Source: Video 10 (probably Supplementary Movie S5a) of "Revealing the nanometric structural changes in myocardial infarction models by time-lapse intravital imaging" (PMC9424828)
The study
The authors open the chest of living mice, rest a stabilizer on the left ventricle and image the beating heart by two-photon microscopy, to study subcellular structures of cardiomyocytes in healthy mice and after myocardial infarction.

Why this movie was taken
It belongs to the part on cardiomyocyte nuclei. Red is di-2-anepeq, a membrane dye (cell membrane and T-tubules); blue is Hoechst (nuclei). Both were injected into the tail vein. A few nuclei are overlaid in yellow, apparently outlined by software; the paper does not explain this. Single panel, 150 frames; printed clock 0 to 4.966 s, about 30 frames per second. Scale bar 40 µm. The image field changes position on the black canvas, probably from alignment.

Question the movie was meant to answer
How do the nuclei of cardiomyocytes lie and behave as the heart beats, and do their size and shape change?

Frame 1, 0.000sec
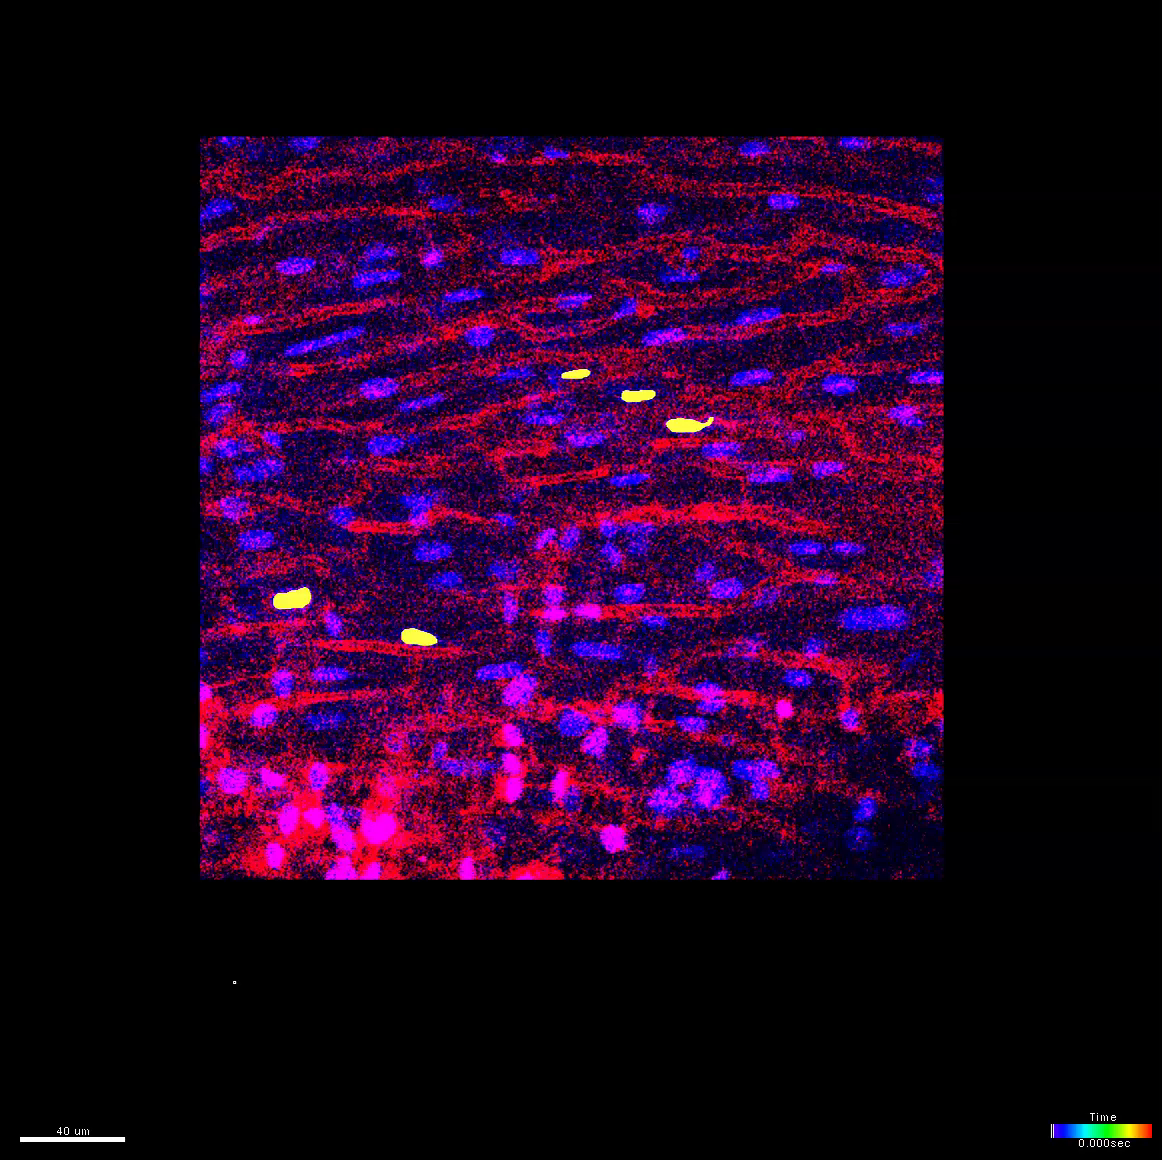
The left ventricular wall here is a sheet of cardiomyocytes lying side by side, with capillaries and connective-tissue cells between them. Di-2-anepeq outlines the cells as long, gently curved borders roughly 20 µm apart, about one myocyte width, though some of these lines are probably capillary walls, since the dye arrived through the blood. T-tubules are not clearly resolved. Hoechst shows many elongated nuclei, about 10-15 µm long, lying parallel to the borders. Those inside the wide fibres are probably myocyte nuclei, while thin ones along the borders may be endothelial cells or fibroblasts.

In each beat, calcium release lets myosin pull on actin, so sarcomeres shorten and the cell thickens. The nucleus is tethered to the cytoskeleton and should be carried along and mildly squeezed: in isolated adult cardiomyocytes, 11% sarcomere shortening shortens the nucleus by about 7% while it widens (PMC12611788). The experiment follows five outlined nuclei to separate this deformation from whole-tissue movement.

Now the myocytes are well aligned across most of the field, but one frame cannot show whether they are contracting or relaxed. Toward one edge, this order gives way to crowded, rounder nuclei with strong signal from both dyes. These are probably non-myocytes, perhaps near the epicardial surface. The authors present a nuclear-area trace of these same outlines as healthy heart, so infarct inflammation is unlikely, but cells drawn in by the surgery remain possible.

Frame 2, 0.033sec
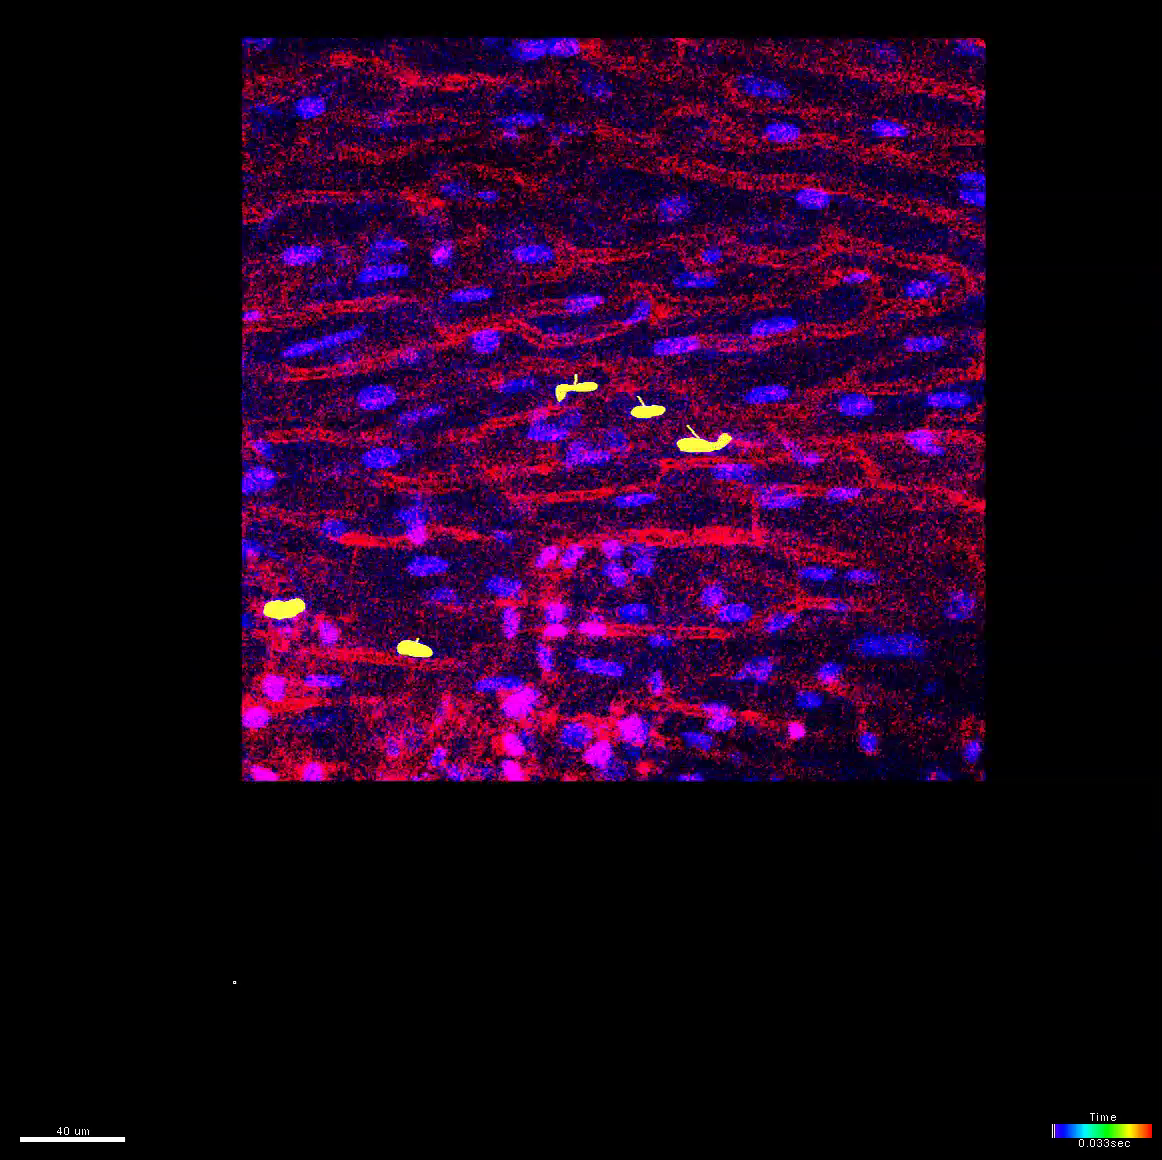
The beat is carrying this patch of ventricular wall mostly sideways across its fibres. Between frames, the tissue moved roughly 40 µm through the imaged field, which the alignment largely cancels, so new fibres entered on one side while much of the crowded, round-celled zone left on the other. Most nuclei can still be matched, so the focal plane is roughly kept.

The remaining movement is uneven: the three central outlined nuclei shifted about 5-10 µm and the other two about 4 µm. The thin spikes are probably software tracks pointing back to earlier positions. Myocyte rows beyond the central trio spread apart by about 10-14%, while spacing along the fibres grew about 3%. Shortening myocytes would thicken but draw nuclei closer along the fibres, so this is not clear contraction; tissue moving during the scan could stretch the image similarly. The nuclei keep nearly the same size. One outline gains a hook, probably a segmentation error.

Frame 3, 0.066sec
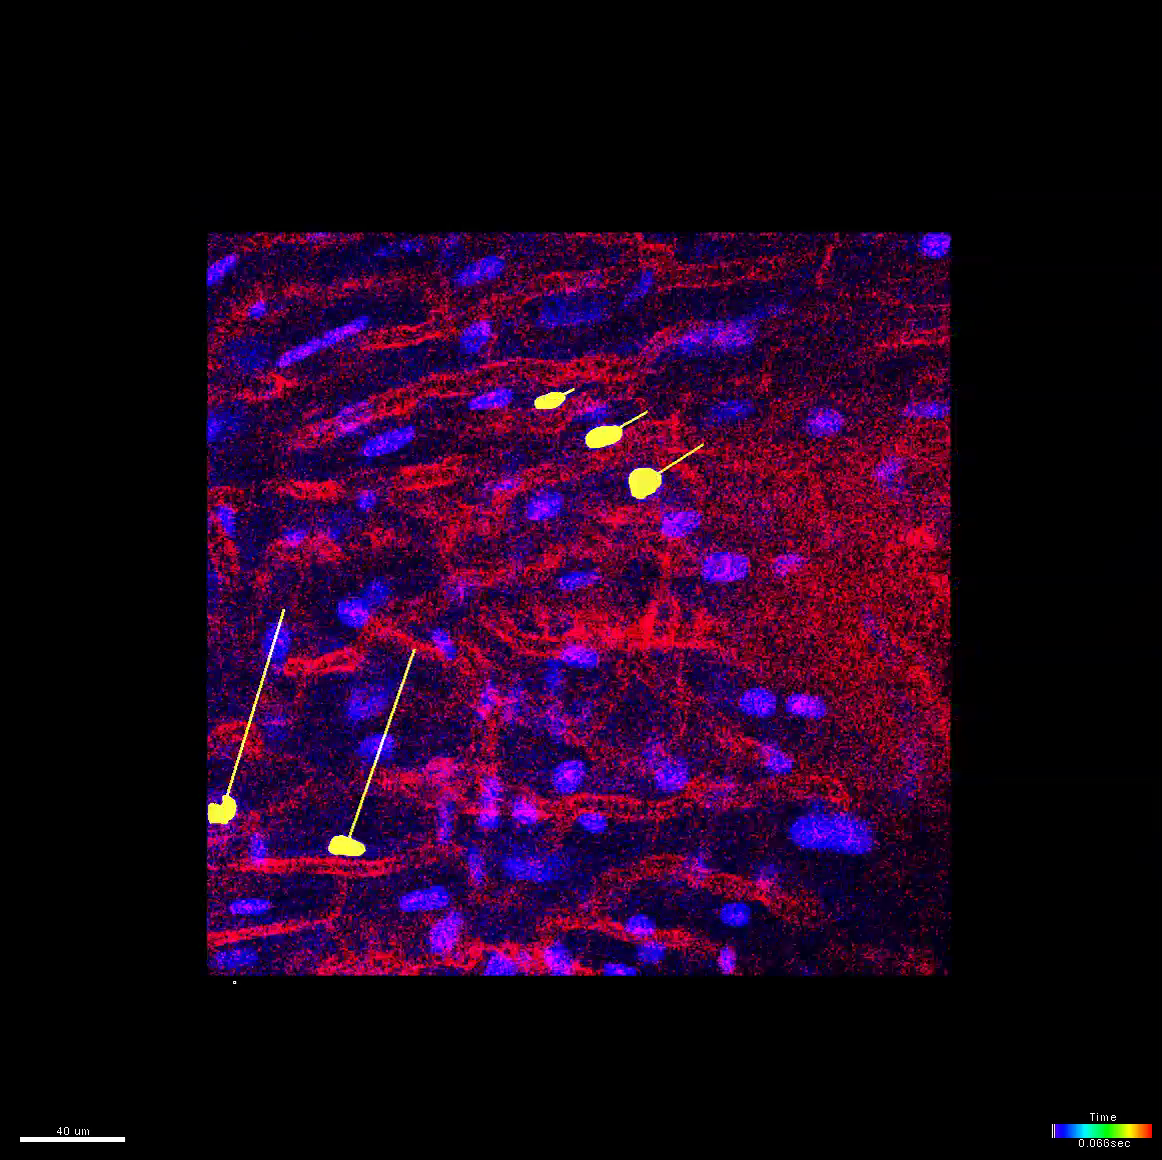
The wall is now in a fast phase of the beat, moving far enough during the scan to pull rows of myocytes apart in the image. The central outlined nuclei shift about 11-26 µm and the other two about 80 µm, while an elongated nucleus on the far side of the trio barely moves. The gap across the fibres grows by about 80%, far beyond plausible myocyte thickening. Matched nuclei shift progressively more from row to row, so tissue motion during line scanning probably causes most of the stretch, supporting that earlier suspicion.

The trio also draws closer along the fibres, but this is mainly shear between rows: unmarked nuclei within a row keep their spacing to within about 2%, so sarcomere shortening is not shown. The trio's rounder outlines therefore cannot be read simply as squeezing, and one outer nucleus is cut by the field edge.

Beside the trio, diffuse di-2-anepeq signal replaces clear fibre borders, probably because the wall tilts into another depth.

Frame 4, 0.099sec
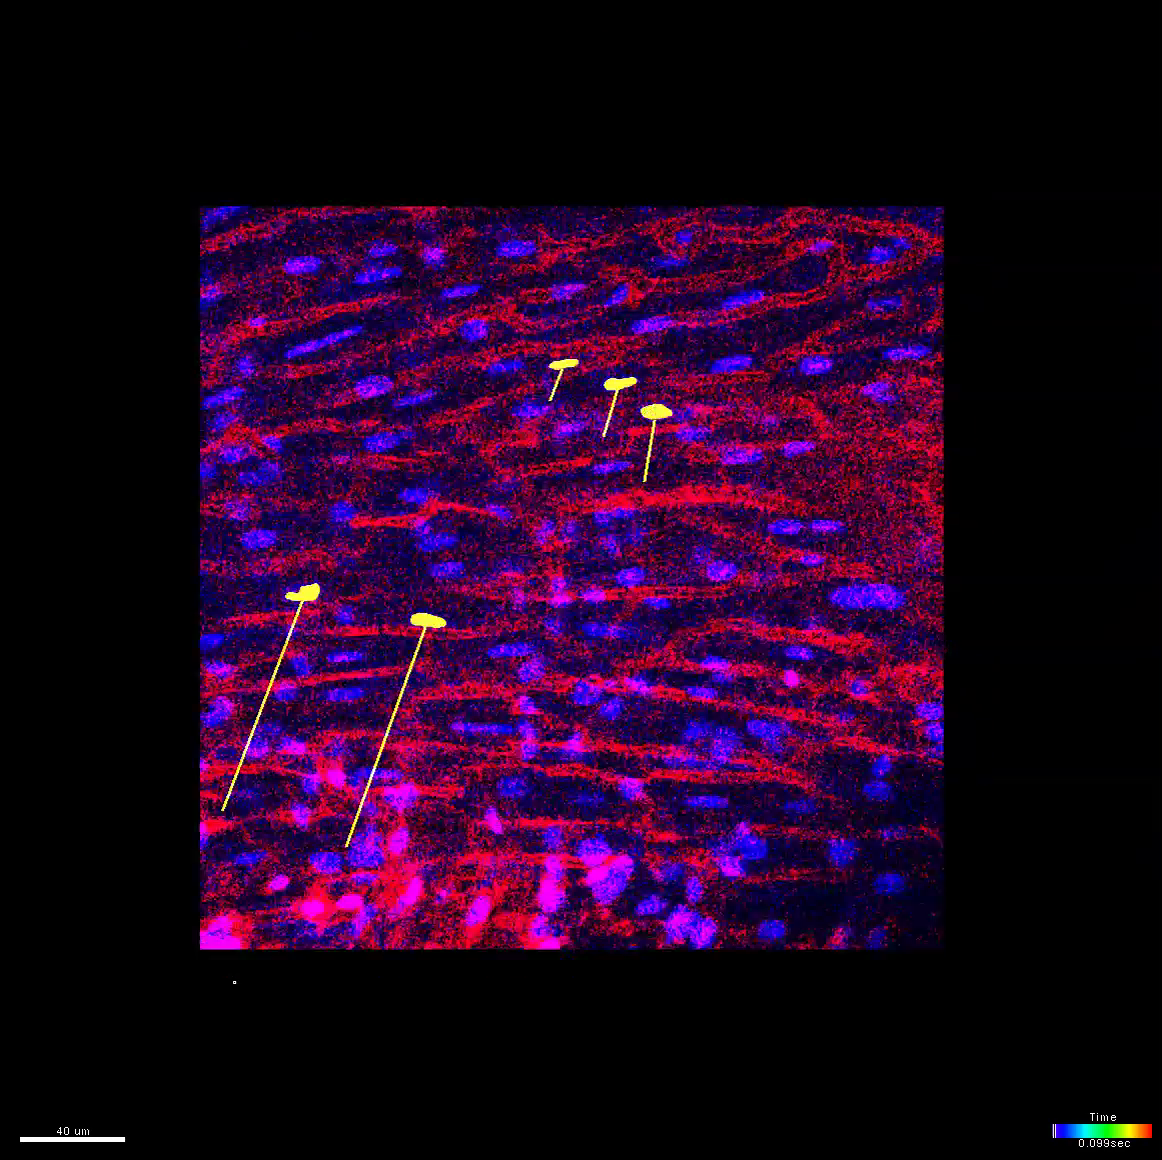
The wall has left its fastest sweep, and the rows of myocytes close up again. The central outlined nuclei shift about 15-27 µm and the outer two about 90 µm, roughly reversing their previous excursion, so the gap between the groups shrinks by over 40%, almost to its 0.033 s value. Such quick recovery supports scan distortion rather than lasting myocyte thickening. Clear di-2-anepeq borders return beside the trio and the crowded, brightly stained cells re-enter, so the wall has probably swung back to nearly its earlier depth.

Unlike before, unmarked nuclei within several rows now lie about 5-10% closer along the fibres. Shear between rows explains this poorly, so it is the first hint of sarcomere shortening, though tilt could also cause it and the outer outlined pair keeps its spacing.

The trio's nuclei look flatter, but unmarked neighbours flatten too, so myocytes need not be squeezing them. The hooked outline remains unreliable.

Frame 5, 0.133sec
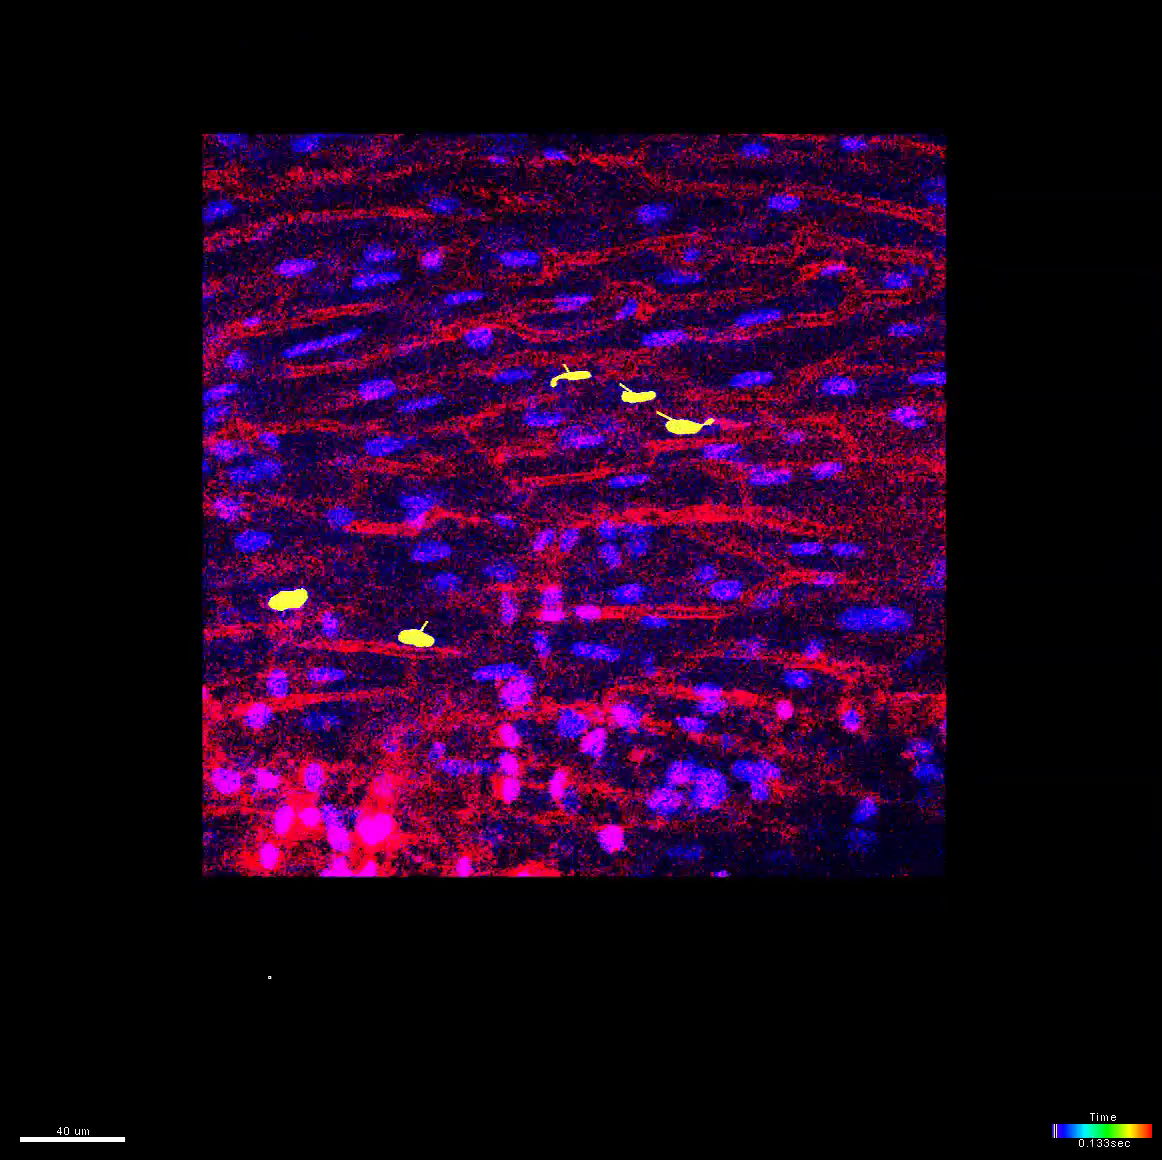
The wall is still swinging, but more uniformly: the tissue crossed the imaged field by about 32 µm, mainly across the fibres. Alignment leaves only 6-12 µm of movement in the central outlined nuclei and 7-8 µm in the outer pair, far less than the previous 90 µm.

Unmarked nuclei within several rows move about 4% apart along the fibres, undoing much of their earlier approach. This could be sarcomeres re-lengthening, but myocytes that lengthen at constant volume should thin, and here many rows spread by about 10-20% instead of closing. Tilt or scan distortion therefore remains at least as likely, and the earlier hint of shortening is weakened.

Toward the crowded edge, fibre borders blur while several rounded cells brighten with both dyes, probably because that side of the wall tilted toward their layer. Unmarked nuclei keep nearly the same size. The outer nucleus's thicker outline, and the new tails on two central ones, probably reflect segmentation rather than deformation.

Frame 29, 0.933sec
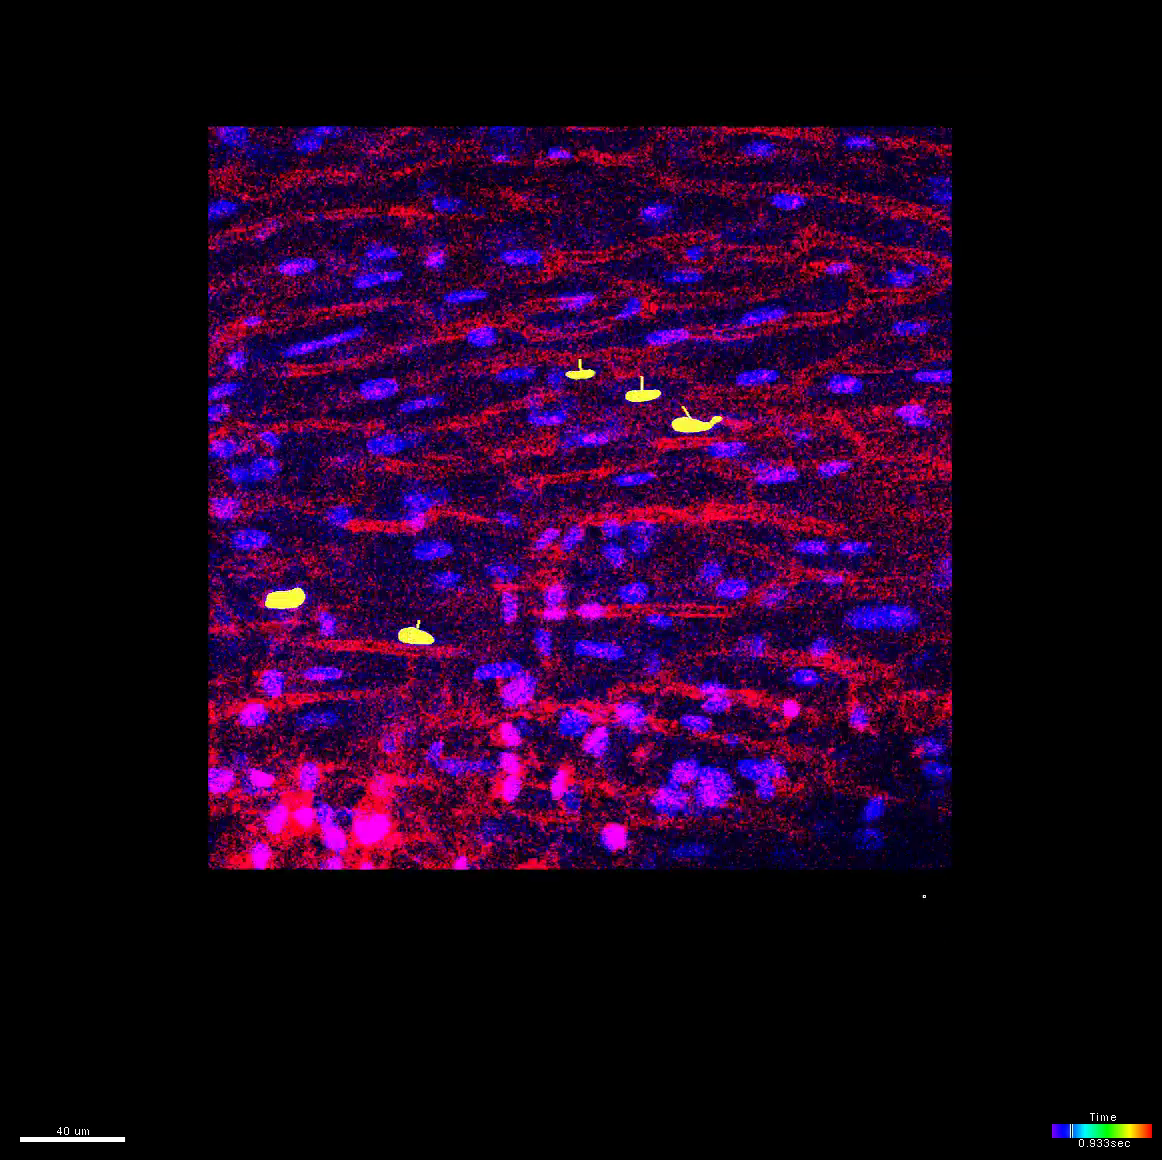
The wall has returned to almost the same configuration after about six beats. The same fast sweep and spring-back recur every 0.13 s, about 450 beats per minute, a plausible rate for an anaesthetised mouse. Matched nuclei and di-2-anepeq borders lie within a few micrometres of their earlier positions: row spacing is essentially unchanged, and spacing along the fibres differs by at most about 2%, mainly toward the crowded edge. The matrix and neighbouring myocytes probably guide this elastic return.

Nuclei also keep their size and orientation at this phase, so any deformation during the beat reverses. The hook on one central nucleus has vanished while nearby nuclei look unchanged, supporting a segmentation error.

The crowded, strongly stained cells keep the same arrangement, so they are probably held in tissue or adherent to vessels, not flowing freely in blood.

The hint of shortening did not repeat. Beat by beat the spring-back image lost it: by 0.900 s nuclei lie about 4-7% farther apart along the fibres than in the first spring-back, with row spacing the same. Slow settling of the muscle under the stabilizer, or a small change of depth or tilt, would do this; a fixed contraction phase would not.

